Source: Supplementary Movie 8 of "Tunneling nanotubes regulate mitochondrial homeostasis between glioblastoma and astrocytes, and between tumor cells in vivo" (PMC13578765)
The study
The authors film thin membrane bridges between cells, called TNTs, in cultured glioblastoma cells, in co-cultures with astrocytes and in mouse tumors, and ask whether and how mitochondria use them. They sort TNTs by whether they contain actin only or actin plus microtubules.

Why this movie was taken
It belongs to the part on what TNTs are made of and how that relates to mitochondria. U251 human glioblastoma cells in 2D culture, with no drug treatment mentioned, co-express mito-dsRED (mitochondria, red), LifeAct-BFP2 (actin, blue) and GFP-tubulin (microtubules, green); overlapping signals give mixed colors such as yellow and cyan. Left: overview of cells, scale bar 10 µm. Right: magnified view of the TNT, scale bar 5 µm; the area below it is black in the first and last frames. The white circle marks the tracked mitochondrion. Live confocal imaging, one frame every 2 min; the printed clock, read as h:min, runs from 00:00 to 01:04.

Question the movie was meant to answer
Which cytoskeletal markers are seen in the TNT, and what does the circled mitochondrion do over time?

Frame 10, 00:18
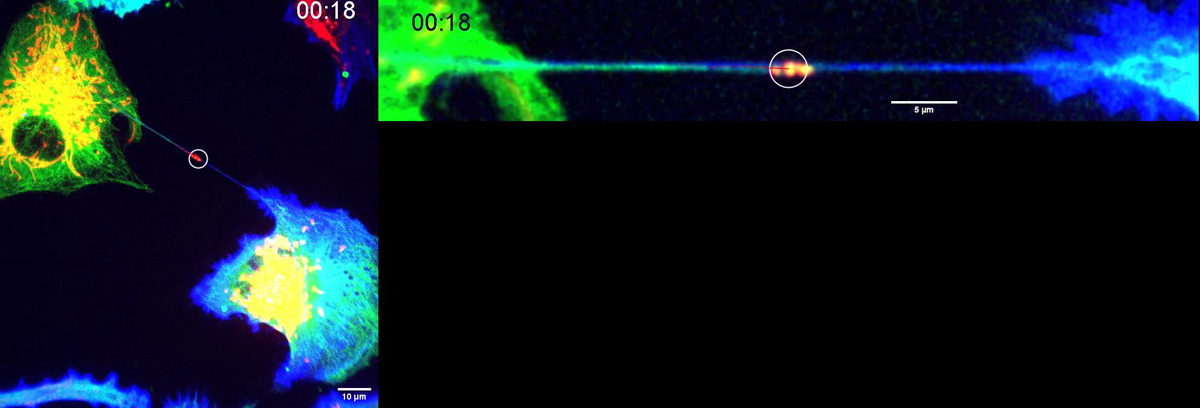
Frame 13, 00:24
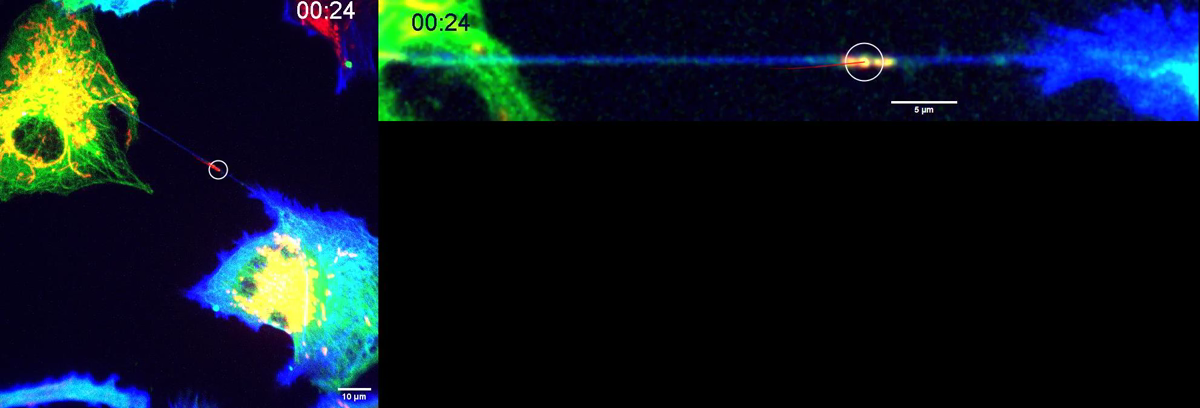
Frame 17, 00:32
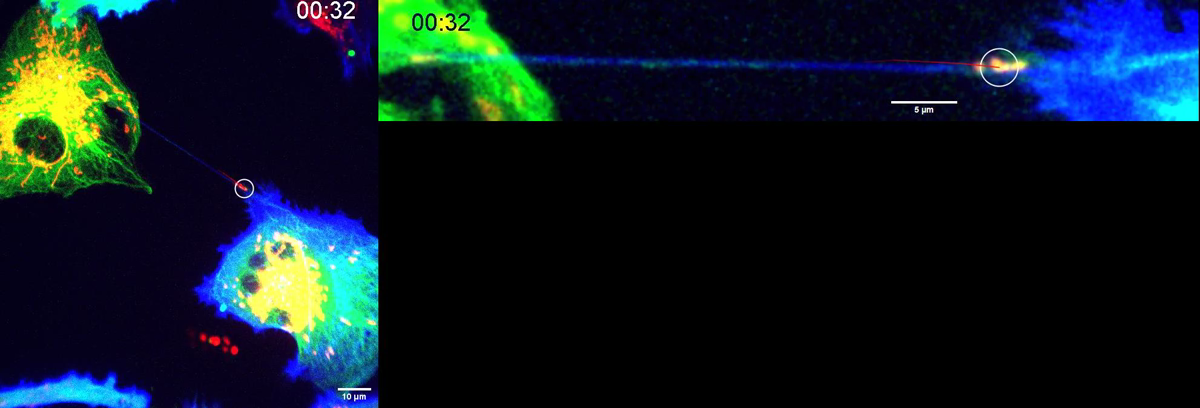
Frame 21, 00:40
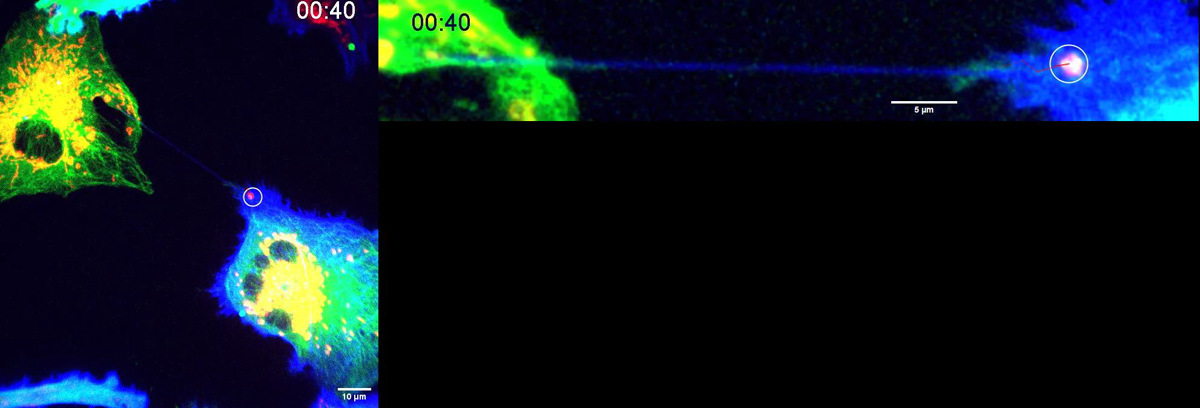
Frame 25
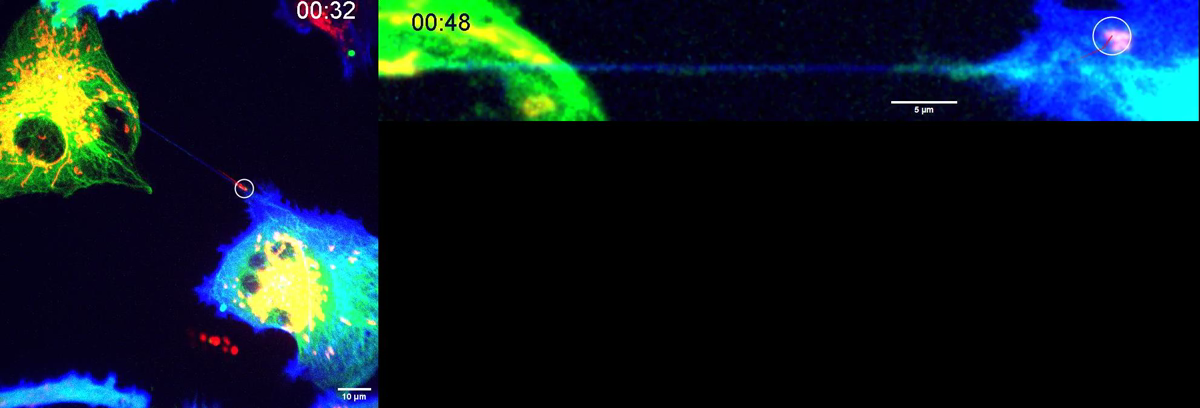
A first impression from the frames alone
The travelling mitochondrion trails a very thin mito-dsRED thread, which disappears as the organelle rounds up on arrival. Seen: between about 00:24 and 00:36 a hair-thin mito-dsRED line extends several micrometres behind the bright beaded body, most clearly at 00:28-00:36. At 00:34 it lies slightly off the LifeAct line. By 00:38 it is no longer visible and the organelle is compact. Earlier, at 00:12-00:14, a shorter mito-dsRED tail also trails the brighter leading part. The organelle looks longer in mid-crossing than at the start. Known: kinesin pulling can draw thin tubules out of mitochondria. Inference: the mitochondrion may be pulled from its front while its rear stays tethered to the bridge membrane, actin or a separate track, and the tail recoils or detaches after entry. That would be direct mechanical evidence of a pulling force, which the notes did not describe. Alternatives are motion of the bridge or organelle during a slow scan or z-stack, or small mitochondrial fragments left behind.

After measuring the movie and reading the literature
The "mitochondrial thread" is a drawn tracking line
The hair-thin red line behind the travelling mitochondrion is not part of the organelle: it is the fading track line drawn through the mitochondrion's previous four positions.

The question was whether a mitochondrion crossing a nanotube between two glioblastoma cells drags a thin thread of itself behind it, as an organelle pulled from the front and held at the rear might. The raw red channel, the direct test, is not available. The exported movie is enough: there is a thin red line, but it is a drawing.

The line trails the circled organelle for most of the film, not only from 00:24 to 00:36. After arrival it does not recoil; it becomes a zigzag with sharp corners and is painted over the organelle up to the centre of the circle. Joining the circle's earlier centres with straight lines predicts it to a median of 0.14 pixels (1,066 columns, 20 frames). As a null, I tried every other stretch of the same track: the correct one fitted best in 18 of 20 frames. The exceptions are frames 27 and 28, where the line is short and faint. In frames 13-20 the actin bridge misses it by 7 pixels and a straight tether by 2. Brightness follows age: 84, 55, 27, then about 2 and 1 grey levels at ages 2 to 6 frames. It is about 2 pixels wide (0.15 µm), against 11-13 for the organelle, and lies up to 1.1 µm off the bridge in frames 17-20, though on it at frame 15. Single frames fit less well, notably 12 and 28.

Two of three other movies carry drawn trails. Movie 6 has the same thin red fading polyline (few frames); Movie 7 has a thick grey-white one, plainly graphics. Movie 10 has a circle without a trail in all 31 frames, so trails were a display choice. The paper used TrackMate and captions this movie as highlighting tracking. Which software setting drew the line is inferred.

The paper reports no thread in the passages read. Main figure images could not be opened; the two peer-review pages viewed do not show this event. Real thin mitochondrial tubules drawn by kinesin or force are published (PMC7478960, PMC10998583); this is not an instance.

One part of the note survives. Excluding the line, the body is 2.0-2.3 µm early, 3.3-4.1 µm in frames 11-17 and 1.5-1.8 µm after entry. A separate bead at frames 11-12 leaves two mitochondria, stretching or rotation open. It is one saturated event with no measure of force.

Verdict: the line exists, its reading as mito-dsRED is wrong, and the pulling inference falls with it.

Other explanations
1. Mitochondrial tubule pulled at the front and tethered behind: <0.01 for this line. It should follow the bridge and be straight under tension; the line is kinked at old positions and fits the bridge 7 px and a chord 2 px worse-case medians against 0.24 px for the past track. A real tubule hidden beneath the drawn line cannot be excluded without raw data, but segments older than four frames show only 0.8-2.4 grey levels.
2. Material or fragments left along the path: <0.01. It could lie on past positions, but should shift with the bridge and not disappear at a fixed four segments.
3. Motion blur or slow z-stack: <0.01. It cannot give a thin kinked line spanning four 2-min intervals.
4. For the real body-length change only: stretching, two adjacent mitochondria, or turning on arrival. Not separable here; a separate bead is visible at frames 11-12 and body width rises to 21 px at frame 18.

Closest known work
PMC13578765 (source, opened): states TrackMate tracking, which explains the line; nothing new remains.
PMC7478960 (opened at passages): KIF5B-driven thin tubules from mitochondria along microtubules; the real phenomenon the reader had in mind. Differs: seen inside cells, as membrane, not as a line through past tracked positions.
PMC10998583 (opened at passages): mitochondria with a round body and thin tail; tensile force drives tail-autotomy fission. Looks alike, but those tails are labelled mitochondrial membrane.
PMC7670479 (search result only, not opened): TrackMate cell tracking. That TrackMate can draw fading tails is established knowledge, not checked in a paper here.

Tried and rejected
Line follows the actin bridge (7 px) or a straight tether (2 px): both lose to past positions (0.24 px). Null test using every other window of the track: own window best in 18 of 20 frames, not in 27 and 28. Positive controls: the same age measurement finds the drawn trails in Movies 6 and 7. Body-length change is not the line: it persists at threshold 200, above the line's peak of about 88. The overview panel also shows a short tail at the circle in the viewed frames. First pixel script failed on an import.

